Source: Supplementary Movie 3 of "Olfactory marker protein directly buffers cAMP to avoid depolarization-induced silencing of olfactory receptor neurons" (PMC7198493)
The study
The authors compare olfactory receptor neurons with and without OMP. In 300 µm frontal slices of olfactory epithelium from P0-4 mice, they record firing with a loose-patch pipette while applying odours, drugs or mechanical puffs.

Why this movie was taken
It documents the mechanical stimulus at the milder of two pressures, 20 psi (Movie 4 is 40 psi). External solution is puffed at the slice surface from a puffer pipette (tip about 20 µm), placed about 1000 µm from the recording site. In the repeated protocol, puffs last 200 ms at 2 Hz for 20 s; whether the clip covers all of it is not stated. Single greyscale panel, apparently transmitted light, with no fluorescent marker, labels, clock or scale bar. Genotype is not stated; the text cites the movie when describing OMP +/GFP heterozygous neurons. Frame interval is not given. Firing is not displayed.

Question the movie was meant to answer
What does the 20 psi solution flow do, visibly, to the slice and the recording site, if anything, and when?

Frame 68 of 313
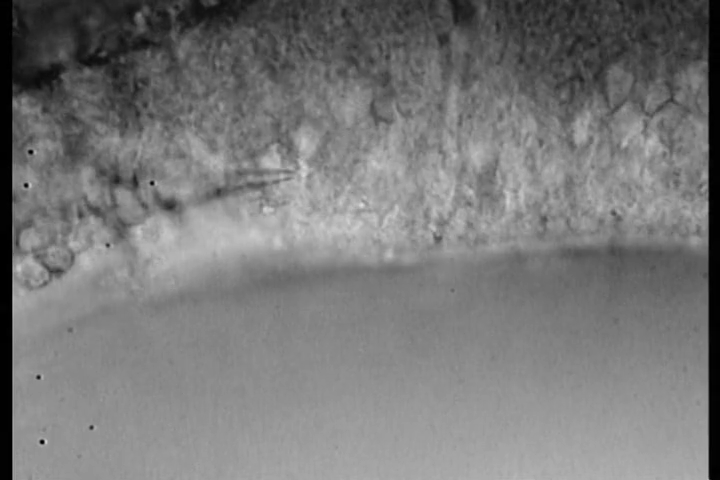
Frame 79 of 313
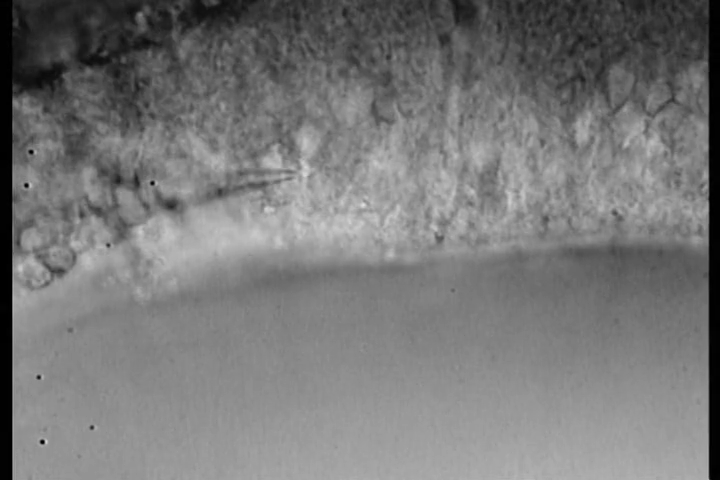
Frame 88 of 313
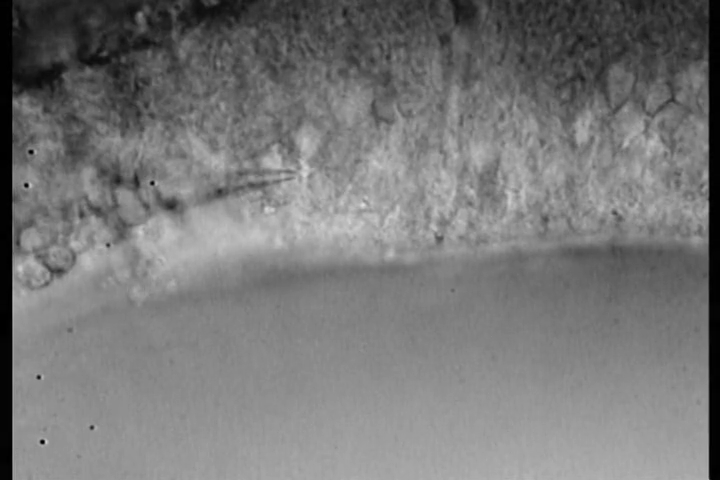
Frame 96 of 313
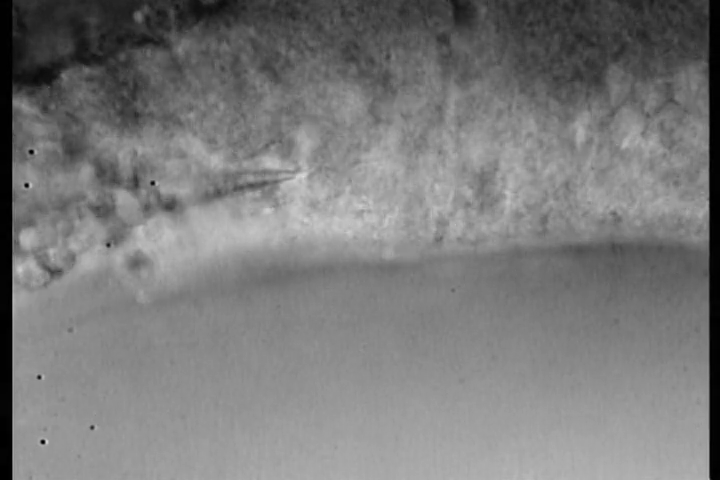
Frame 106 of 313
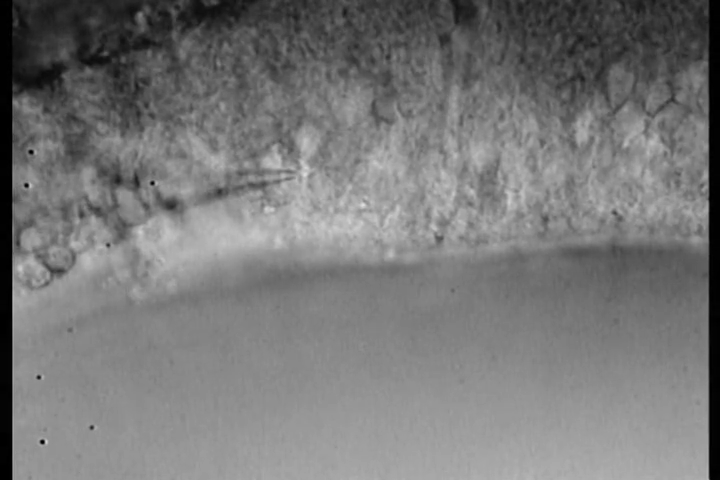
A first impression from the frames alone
The tissue answers the start of each push, not its presumed 200 ms duration, and shows no matching jolt at the end. Frames and notes: focus is lost within one frame at 65, 80, 95, 110, 125 and 140. The sheet is sharp again about three frames later, and only a small sideways offset lasts to about six frames. No second jolt follows. Inference: if the camera ran near 30 frames per second, a 200 ms puff lasts about six frames, so the large movement ends while flow should still be on. A sheet under steady force should stay deflected. The large component may therefore be a pressure transient at valve opening, with the small offset following the sustained flow. The neuron would then receive two stimuli: a brief whole-tissue jolt, then gentler ciliary shear. Spike latency within a puff could separate them.

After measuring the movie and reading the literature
Slice jumps briefly when each puff starts
In all twelve puffs filmed in one field of one slice, the tissue jumped out of focus at once and was back in focus about three video frames later without a comparably large second jump, but nobody recorded when the fluid stopped, so it is untested whether only the start of the puff moves the tissue.

The test this idea most needs, fluid flow timed against tissue motion with puffs of different length, cannot be run: the movies show no valve, pressure or flow, and include no varied duration or no-puff control. Everything below comes from twelve puffs in two movies of one field of one slice.

What is seen is clear. The tissue leaves the focal plane within one frame in 6 of 6 puffs at 20 psi and 6 of 6 at 40 psi, while the pipette tip stays nearly sharp. By the third frame after onset sharpness is 0.89 or more of its earlier value in 12 of 12. At 20 psi the refocused sheet is about one pixel aside and relaxes without reversal in 6 of 6; it is a decaying tail, not the plateau the reader suggested. No later movement of comparable size occurs.

Small end movements are less certain. At the frame where a 200 ms puff would end, change rises in 2 of 6 pulses, on a frame that video coding favours. Injected steps show I would detect 0.2 pixel in the return direction there, but could miss up to half a pixel the other way. At 40 psi, one of six pulses briefly reverses and another shows a rise. The large raw spike in that movie is mainly brightness.

The cause is open. Six puffs, 15 frames apart, resemble the 3 s, six-mark train in Supplementary Fig. 5f, so about 30 frames per second is likely, and the tissue would refocus while a 200 ms puff should still be on. Recovery is at least as quick at 40 psi although displacement is larger. This favours an onset transient. But at 20 psi the half-focused plateau, abrupt refocus and brightness drop coincide, as if the push itself ended; brightness has opposite sign at the two pressures; and equally blurred neighbouring frames differ in content, perhaps recoil.

The figures and text I examined give firing and commanded durations, not displacement or flow. The 117 ms Het burst resembles the jolt in length, but that is inference. Loss of the rate change with BPIPP or SQ 22,536, and KO firing lasting 1.7 s, speak against simple pipette strain as the driver.

Non-square puff pressure is known (PMC6481047), as is flow-driven viscoelastic motion (PMC8427531). What remains new is only this time course in an olfactory slice: a caution about the stimulus, not a finding about the neurons.

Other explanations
1. The effective push at the tissue ends near +3 (delivery loss, shorter real puff), so the refocus is the end response. About 35%. For: sharpness plateau at +1/+2, simultaneous refocus and brightness fall, then free-looking decay, 20 psi. Against: at 40 psi refocus precedes brightness recovery.
2. Clip speed is not 30 frames/s (at 15 frames/s three frames would be 200 ms). About 10%, lowered by the six-puff, 3 s train in Supplementary Fig. 5f. Container rate and camera are not given in what I read.
3. Video coding or camera creates the defocus. Under 3%. Dust and tip stay visible while tissue blurs; pulse changes of 7-17 grey levels against coding effects of 0.1-0.2. Coding can still affect the fine detail at +1, +2, +6, +10 and +13.
4. A large second jolt at 40 psi. Rejected in 6 of 6: the raw spike is mainly a brightness step; texture change is 2.1-3.3 at +4/+5 against 9.3-9.9 (8.7 in the first pulse) at onset. A small one (1 of 6 reverses) is not excluded.
5. Recoil through other depths: compatible with the main account and rival 1; sign test gave no answer.

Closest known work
Nearest opened: PMC6481047 (passages), air-puff systems: tube pressure oscillates about its steady value for a significant part of a typical puff. Same: a valve puff is not a clean square step. Differs: air, no tissue. Left as new: only the filmed time course of an olfactory slice under two pressures.
PMC8427531 (passages), fluid jet on hair bundles: fast motion then creep in the stimulus direction, held under a square force. Same: flow-driven motion with slow components. Differs: no early return, no whole-slice motion.
PMC7198493 (source; passages, full slice Methods, figures): treats the puff as a 200 ms stimulus.
Not found by title or opening in searches: slice displacement within a puff. Original mechanosensitive olfactory neuron papers are known from memory and were not available to open.

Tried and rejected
Large second jolt at 40 psi from raw differences: mainly a brightness step. Interlaced fields for finer timing: odd and even lines equal. Frame 67 as blend of 66 and 68: adding 66 gave no better fit. Signed defocus: no anticorrelation, undetermined. Step at +6: rises in 2 of 6 only, coding-favoured frame, neither shown nor excluded. Lumen brightness as flow marker: opposite sign at the two pressures. Withdrawn from my first draft: a general 0.2-0.3 px detection limit and 'falls smoothly' at 40 psi.

